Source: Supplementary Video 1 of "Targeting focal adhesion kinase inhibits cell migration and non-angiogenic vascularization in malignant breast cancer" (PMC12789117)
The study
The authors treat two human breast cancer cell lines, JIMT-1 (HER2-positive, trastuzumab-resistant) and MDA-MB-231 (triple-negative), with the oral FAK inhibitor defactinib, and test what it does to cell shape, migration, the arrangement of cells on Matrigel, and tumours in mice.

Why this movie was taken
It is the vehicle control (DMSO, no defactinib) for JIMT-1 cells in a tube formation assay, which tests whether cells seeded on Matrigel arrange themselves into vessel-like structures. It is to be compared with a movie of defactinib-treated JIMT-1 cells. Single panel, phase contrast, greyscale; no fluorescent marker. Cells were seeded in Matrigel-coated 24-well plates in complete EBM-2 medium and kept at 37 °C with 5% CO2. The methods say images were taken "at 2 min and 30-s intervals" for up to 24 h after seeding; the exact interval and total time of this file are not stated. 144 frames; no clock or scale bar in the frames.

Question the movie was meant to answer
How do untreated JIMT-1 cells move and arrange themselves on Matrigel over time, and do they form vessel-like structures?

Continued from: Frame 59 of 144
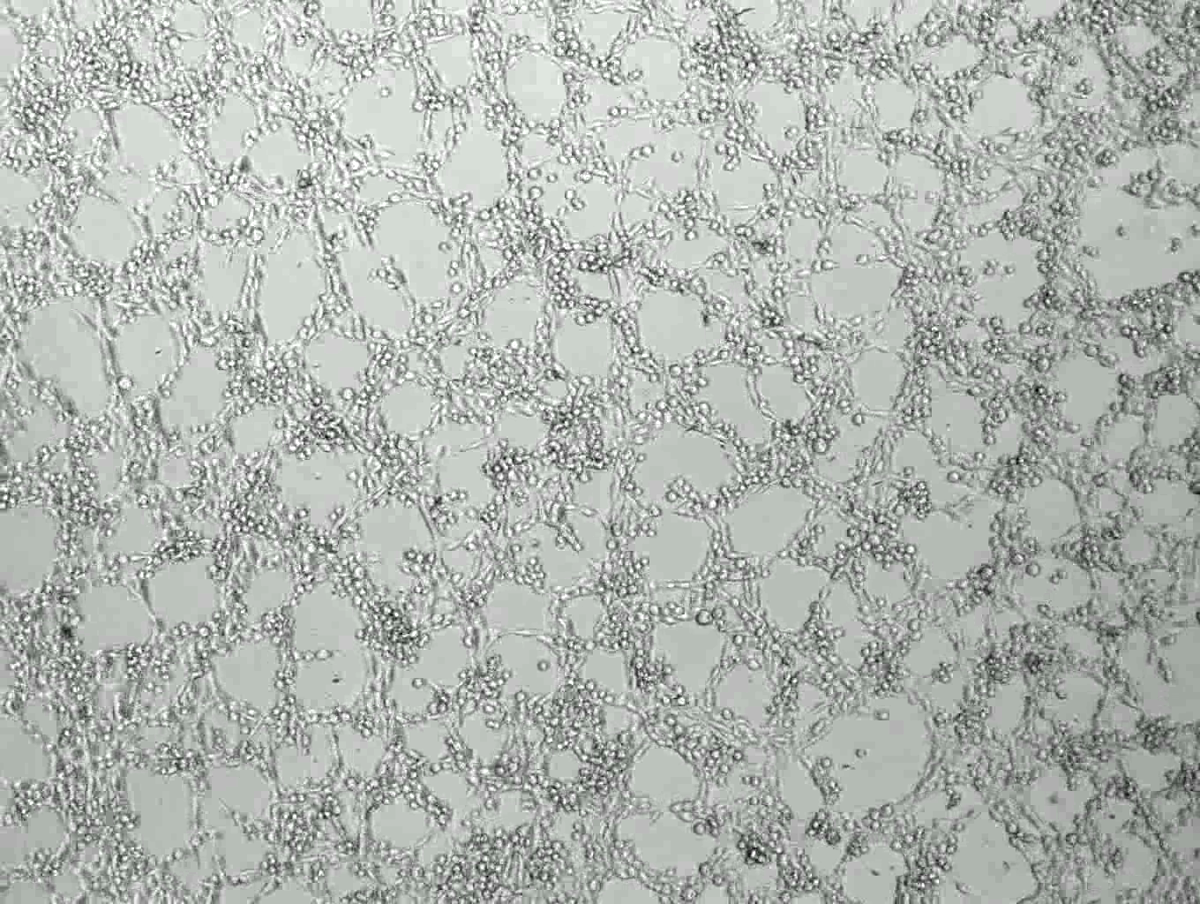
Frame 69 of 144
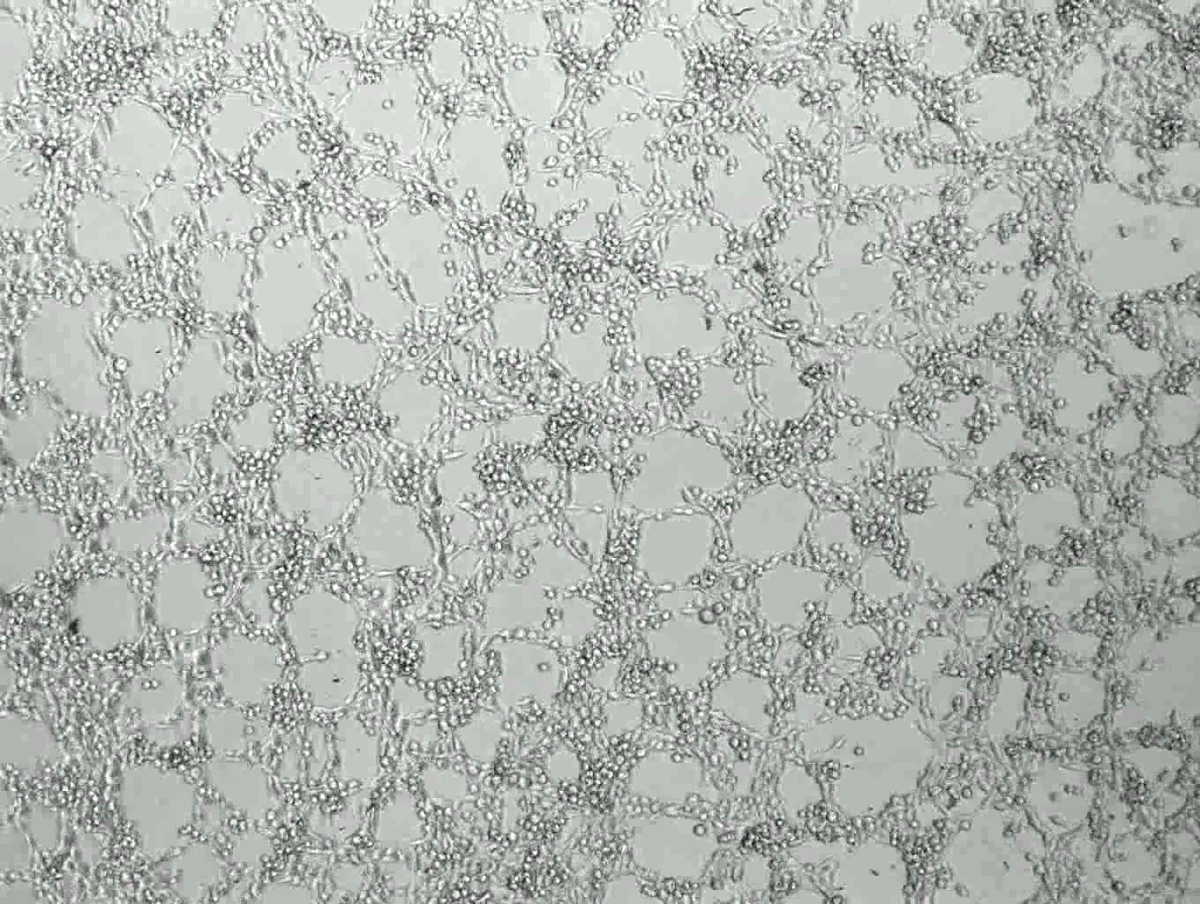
The JIMT-1 cells are rounding off and reinforcing the network they already have, while still opening it in places. Beside the dark fixed particle, two neighbouring spaces become smaller and rounder as the slender partition between them gains cells. Just below, a crowded strand gradually parts around a round cell to leave a new, nearly circular space. Linked cells pulling along a continuous rim would round the spaces, and cells recruited into thin bridges could keep those bridges from snapping, so partitions do not only fail, as in the earlier coarsening.

Cells are also packing more tightly at several junctions, suggesting that cell–cell adhesion draws in cells there while spread neighbours keep the cords taut. A straggler and the speck near it hold their positions throughout, so the changes are local. The heavier junctions move the pattern slightly toward aggregation, but elongated cells still connect them and the network persists.

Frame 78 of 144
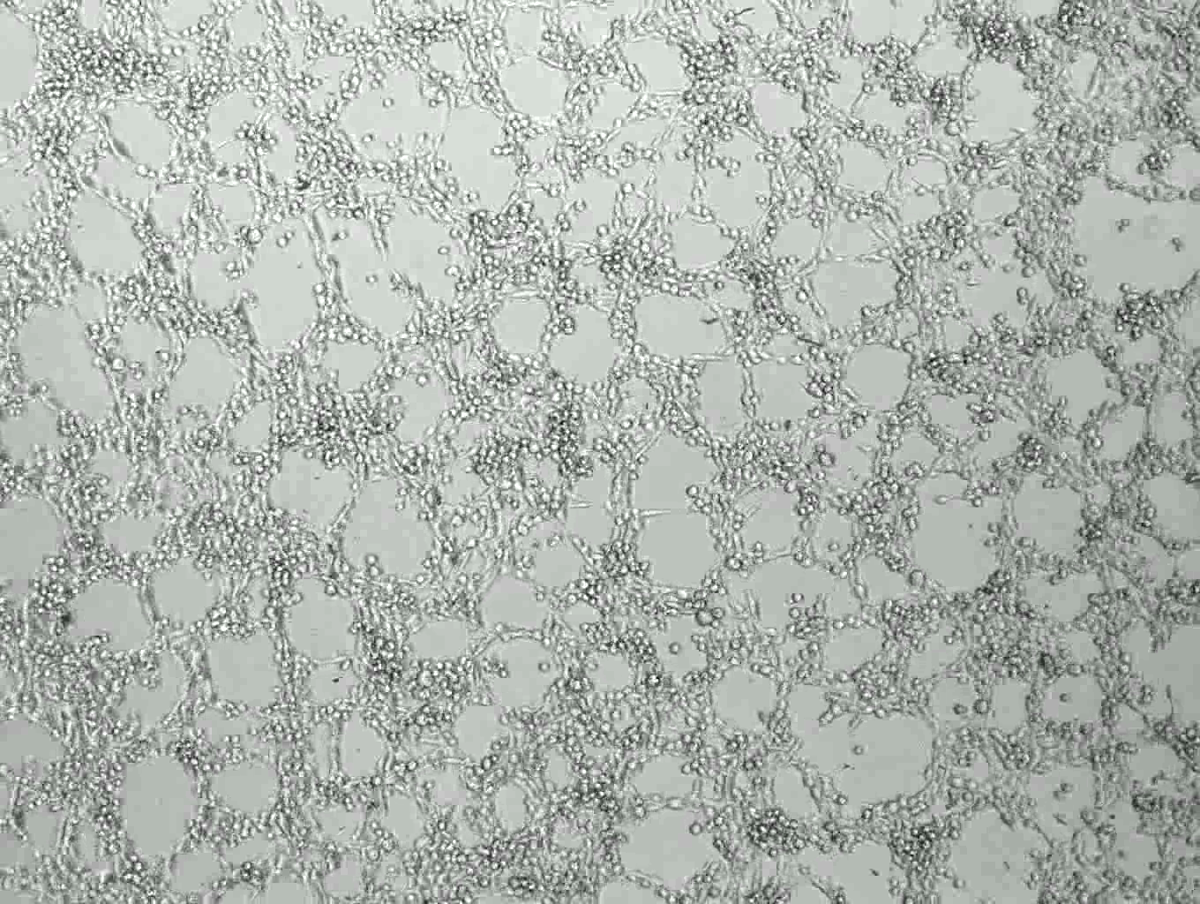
The JIMT-1 cells are keeping their network's layout while changing how individual bridges are built. Centrally, the partition between two large spaces is reduced to slender, tapered processes that change length from moment to moment but still reach across in places. They look like adherent, protruding cells probing and pulling on the gel, the kind of cycle FAK-dependent adhesion turnover would support. Nearby, a beaded chain between two smaller spaces thins and bows into an arch, probably as its cells are drawn toward the ends.

Elsewhere, cells close in: one space contracts around a round cell that first becomes distinct early in the interval and then hardly moves, and neighbouring spaces become rounder and more sharply bordered. Thinning and filling thus proceed side by side, with no net move toward larger spaces. Dense clumps persist at the junctions, so the cells still form neither clean cords nor isolated aggregates, and no lumen can be inferred.

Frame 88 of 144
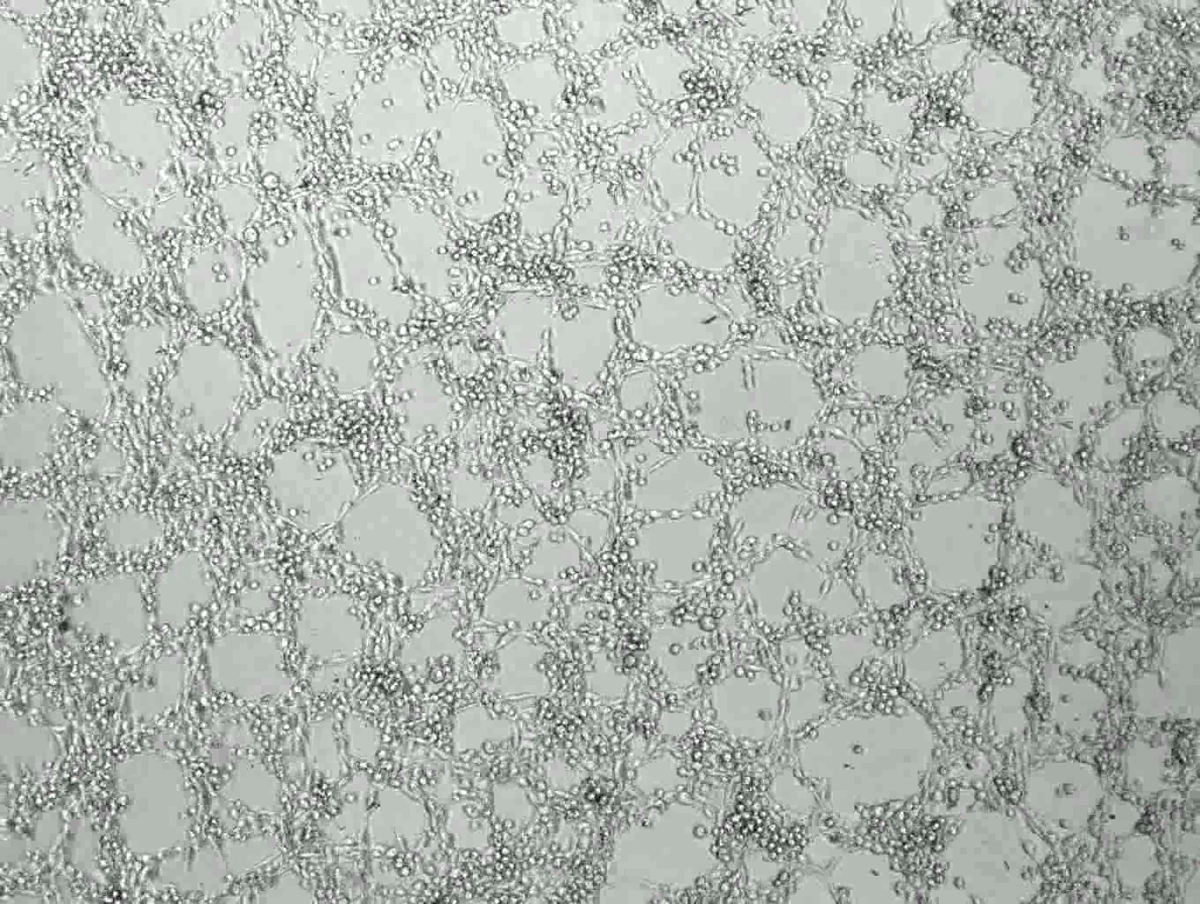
The JIMT-1 cells are losing several thin bridges, although the network as a whole keeps the same bare area and nearly the same number of spaces, so this is local failure balanced elsewhere. Centrally, the partition between two round spaces parts, leaving a stub of cells projecting into one larger space. Nearby, a beaded partition shrinks to a short pair of elongated cells, no longer clearly joined to either rim. Toward the crowded flank, a slender crossing thins over several steps and two more spaces merge.

Weak links probably fail when pull from the thicker cords exceeds the grip of their few cells, which then retract or migrate into the borders. Failure is not universal: the bridge formerly reduced to tapered processes persists as a thin strand, and a clump below the large peripheral space is drawn out into a compact, multicellular cord. Dense junctional heaps remain, so cord-building and aggregation still proceed together.

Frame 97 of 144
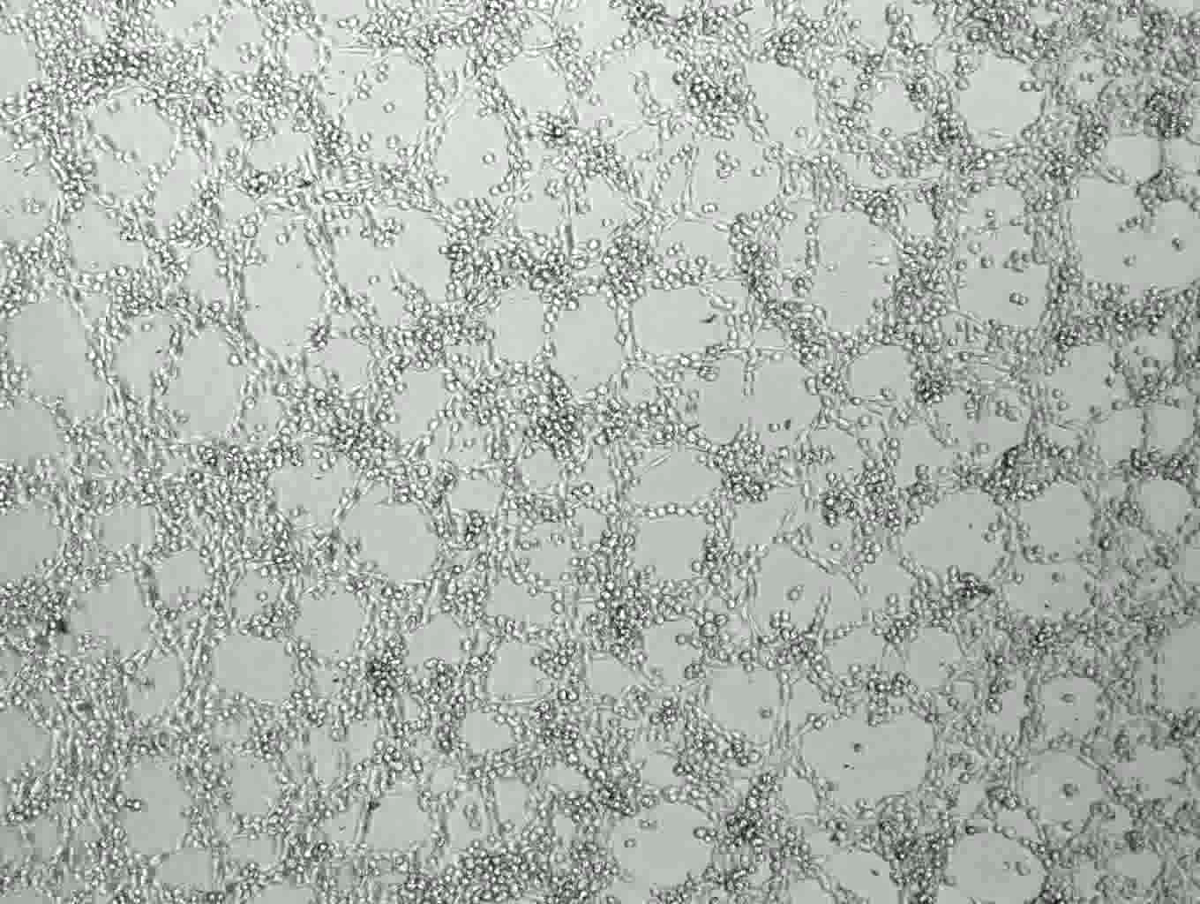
The JIMT-1 cells are rebuilding some bridges while losing others. Centrally, the stub left by the broken partition extends into a beaded chain and again divides the large space in two, so that failure was reversible. Cells probably advanced from the stub or along the rim, gripping the gel through integrins and each other through cadherins until the chain bore tension again.

Nearer the large peripheral space, the opposite unfolds in stages: cells first draw out into a narrow, nearly single-file partition between two neighbouring spaces, which then thins until only slender processes remain. Beside it, a diagonal cord shortens and thickens into a compact, dark clump while the space above widens. Contraction along the cord could pull its cells together, though cells moving in could add to the clump.

Specks in the peripheral space stay put, so these changes are local. Cords appear able to turn into aggregates, while open ends can still reconnect.

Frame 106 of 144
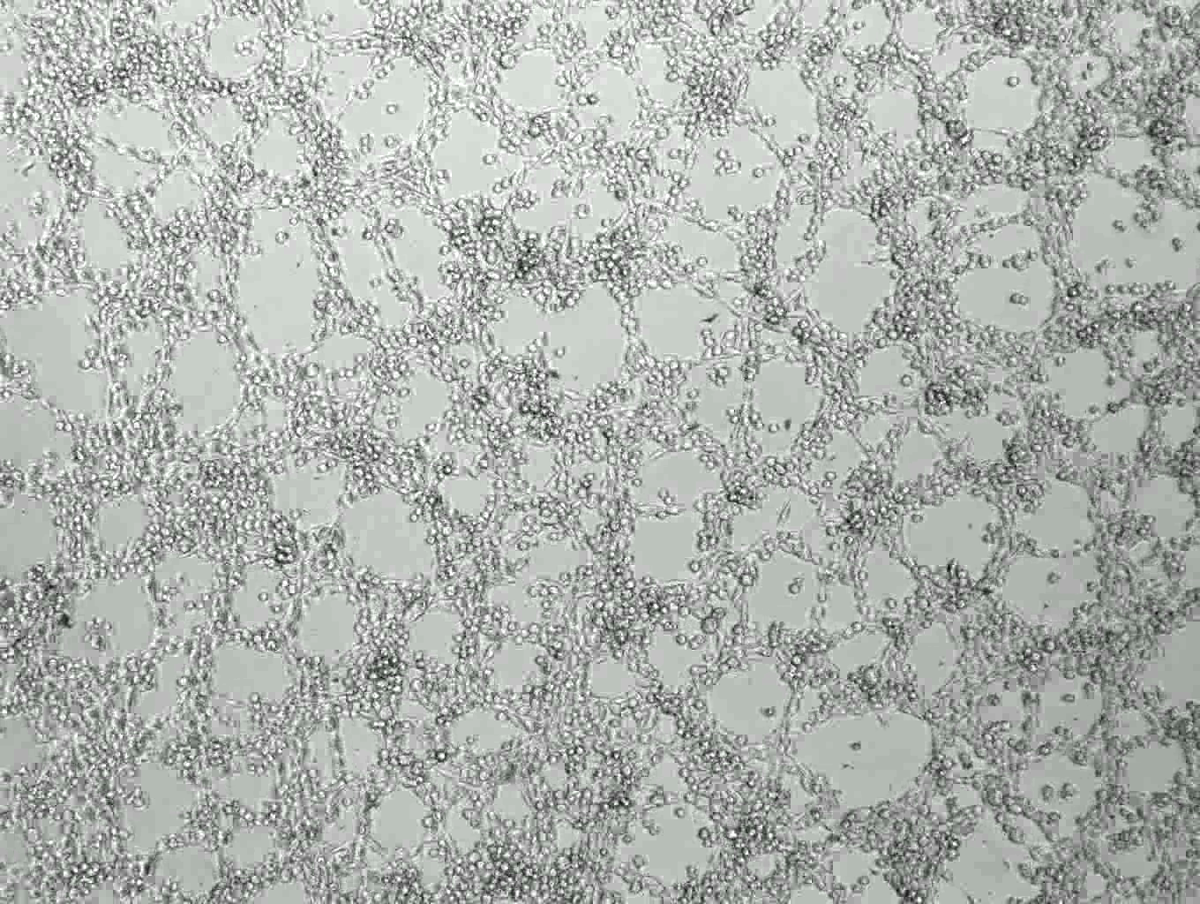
The JIMT-1 cells keep trading bridges, but for the first time the balance tips toward closing space: bare area across the field falls by about a tenth while most spaces persist, so strands are widening at their expense. Centrally, the partition that had re-formed loses cells, thins and parts midway through the interval, and its two spaces are again one. Reconnection there was therefore short-lived, probably because a single-file chain has too few adhesions to resist the pull of the heavy clumps at either end.

Meanwhile, in the neighbouring large space, scattered cells and short projections become a narrow strand, about two cells wide, that crosses much of the opening and persists. A similar chain crosses a space farther toward the sparser edge, and an arch of cells closes off another space, which rounds up below it. Cells probably advance along the gel or one another, using integrin grip and cadherin contacts, and tension then aligns them.

Specks within the large peripheral space stay put as its rim smooths, so the turnover is local. Cells spreading over the gel, loosening from heaps or dividing could all widen the strands, and the movie does not separate them. Dense junctional heaps remain.

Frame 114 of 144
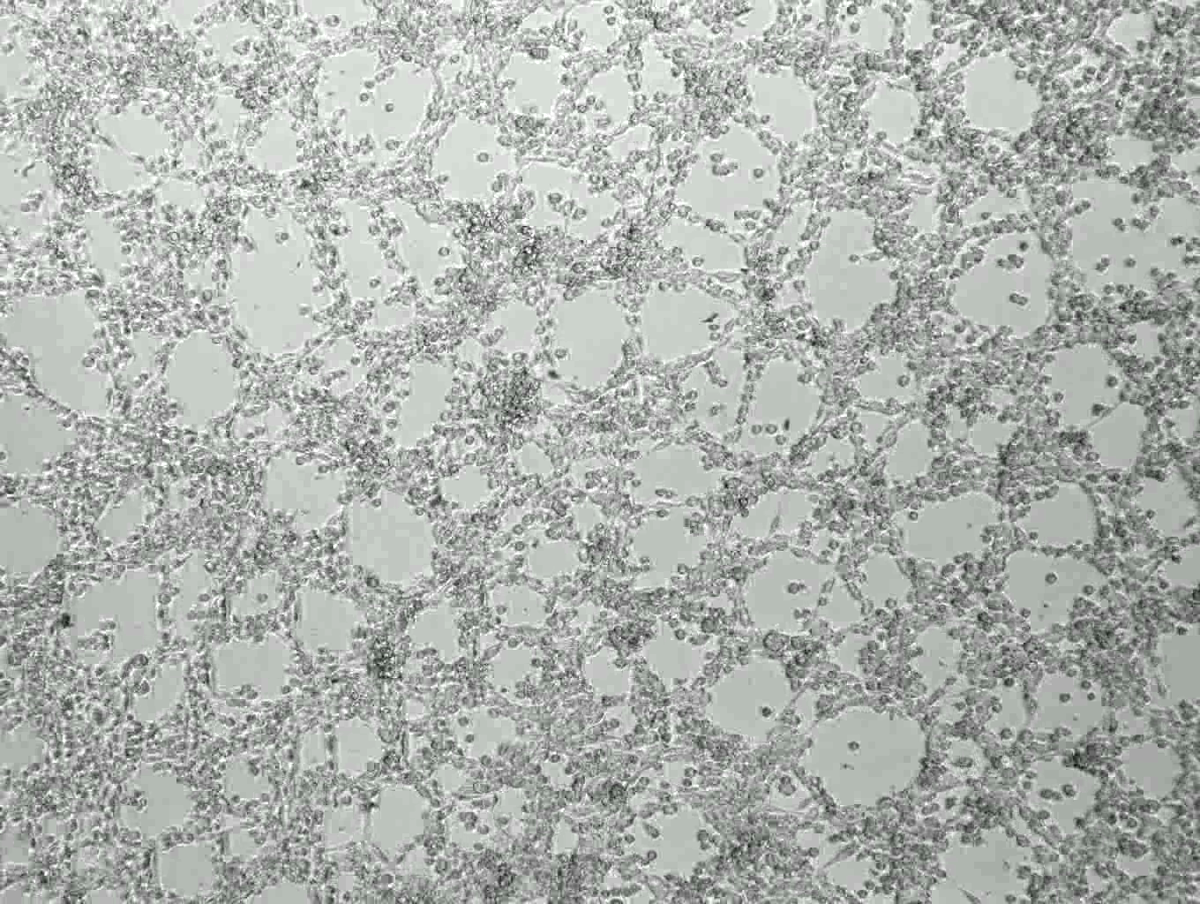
The JIMT-1 cells are compacting some heaps and rounding some spaces, while across the field they go on taking up bare gel, mostly by closing small spaces. Just below the central space, scattered cells gather into one denser clump, and cells divide that space again into a small chamber and a larger, rounder one. The parting described in the last note was therefore temporary too: this bridge repeatedly fails and is rebuilt, probably because cells keep crawling in from its ends while the heaps pull on it.

The large peripheral space changes from an oval to a near circle as cells fill its tapered end, as expected of a linked rim under tension. Beside it, a small opening appears around a round cell, and later a dark knot forms farther toward the edge. The specks inside the large space barely move, so this is local. Several single-file chains still hold.

The greyer cells reflect alternating focus, not spreading. The balance may lean slightly toward aggregation here, but cords still connect the heaps.

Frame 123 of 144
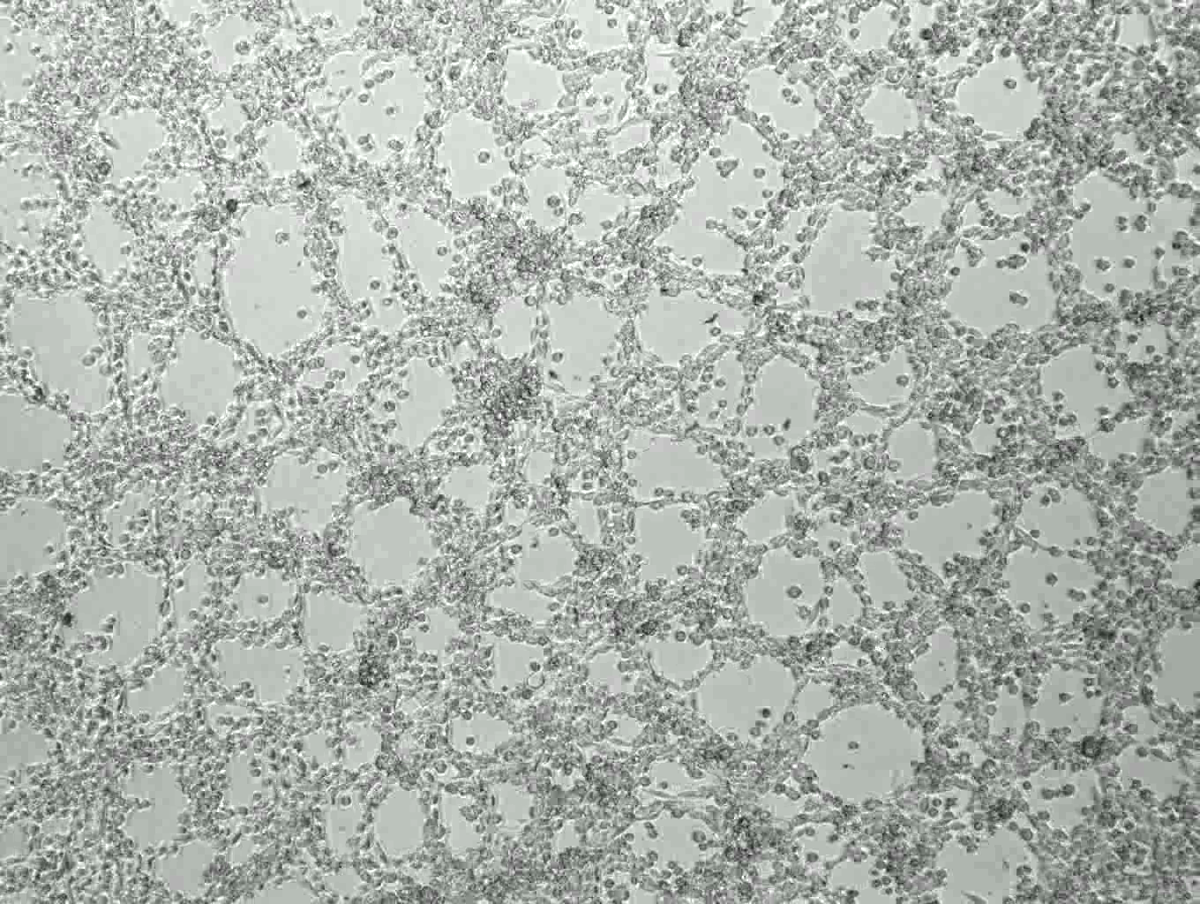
The JIMT-1 cells are thickening some single-file bridges into sturdier cords while others fail, so the network's layout holds as its links are replaced and its bare area keeps shrinking slowly. Beside the dark fixed particle, the beaded vertical chain becomes a broader, bowed border and the space next to it rounds up. Cells probably join this chain and share its load through cadherin contacts. Above it, the row of cells separating two spaces loses its continuity and the spaces merge, leaving only a few cells between them. Toward the sparser edge, the arched chain holds as the border between two spaces, though a clump of its cells peels away at one end, while cells heap into the neighbouring large space and narrow it.

Several compact dark knots appear along cords partway through the interval, and the knot noted earlier persists. They could be tightly contracted cell groups, but dying cells or gathered debris would look similar. The near-circular peripheral space and its speck barely change, again placing the remodelling locally. Cords and heaps still coexist, with no lumen shown.

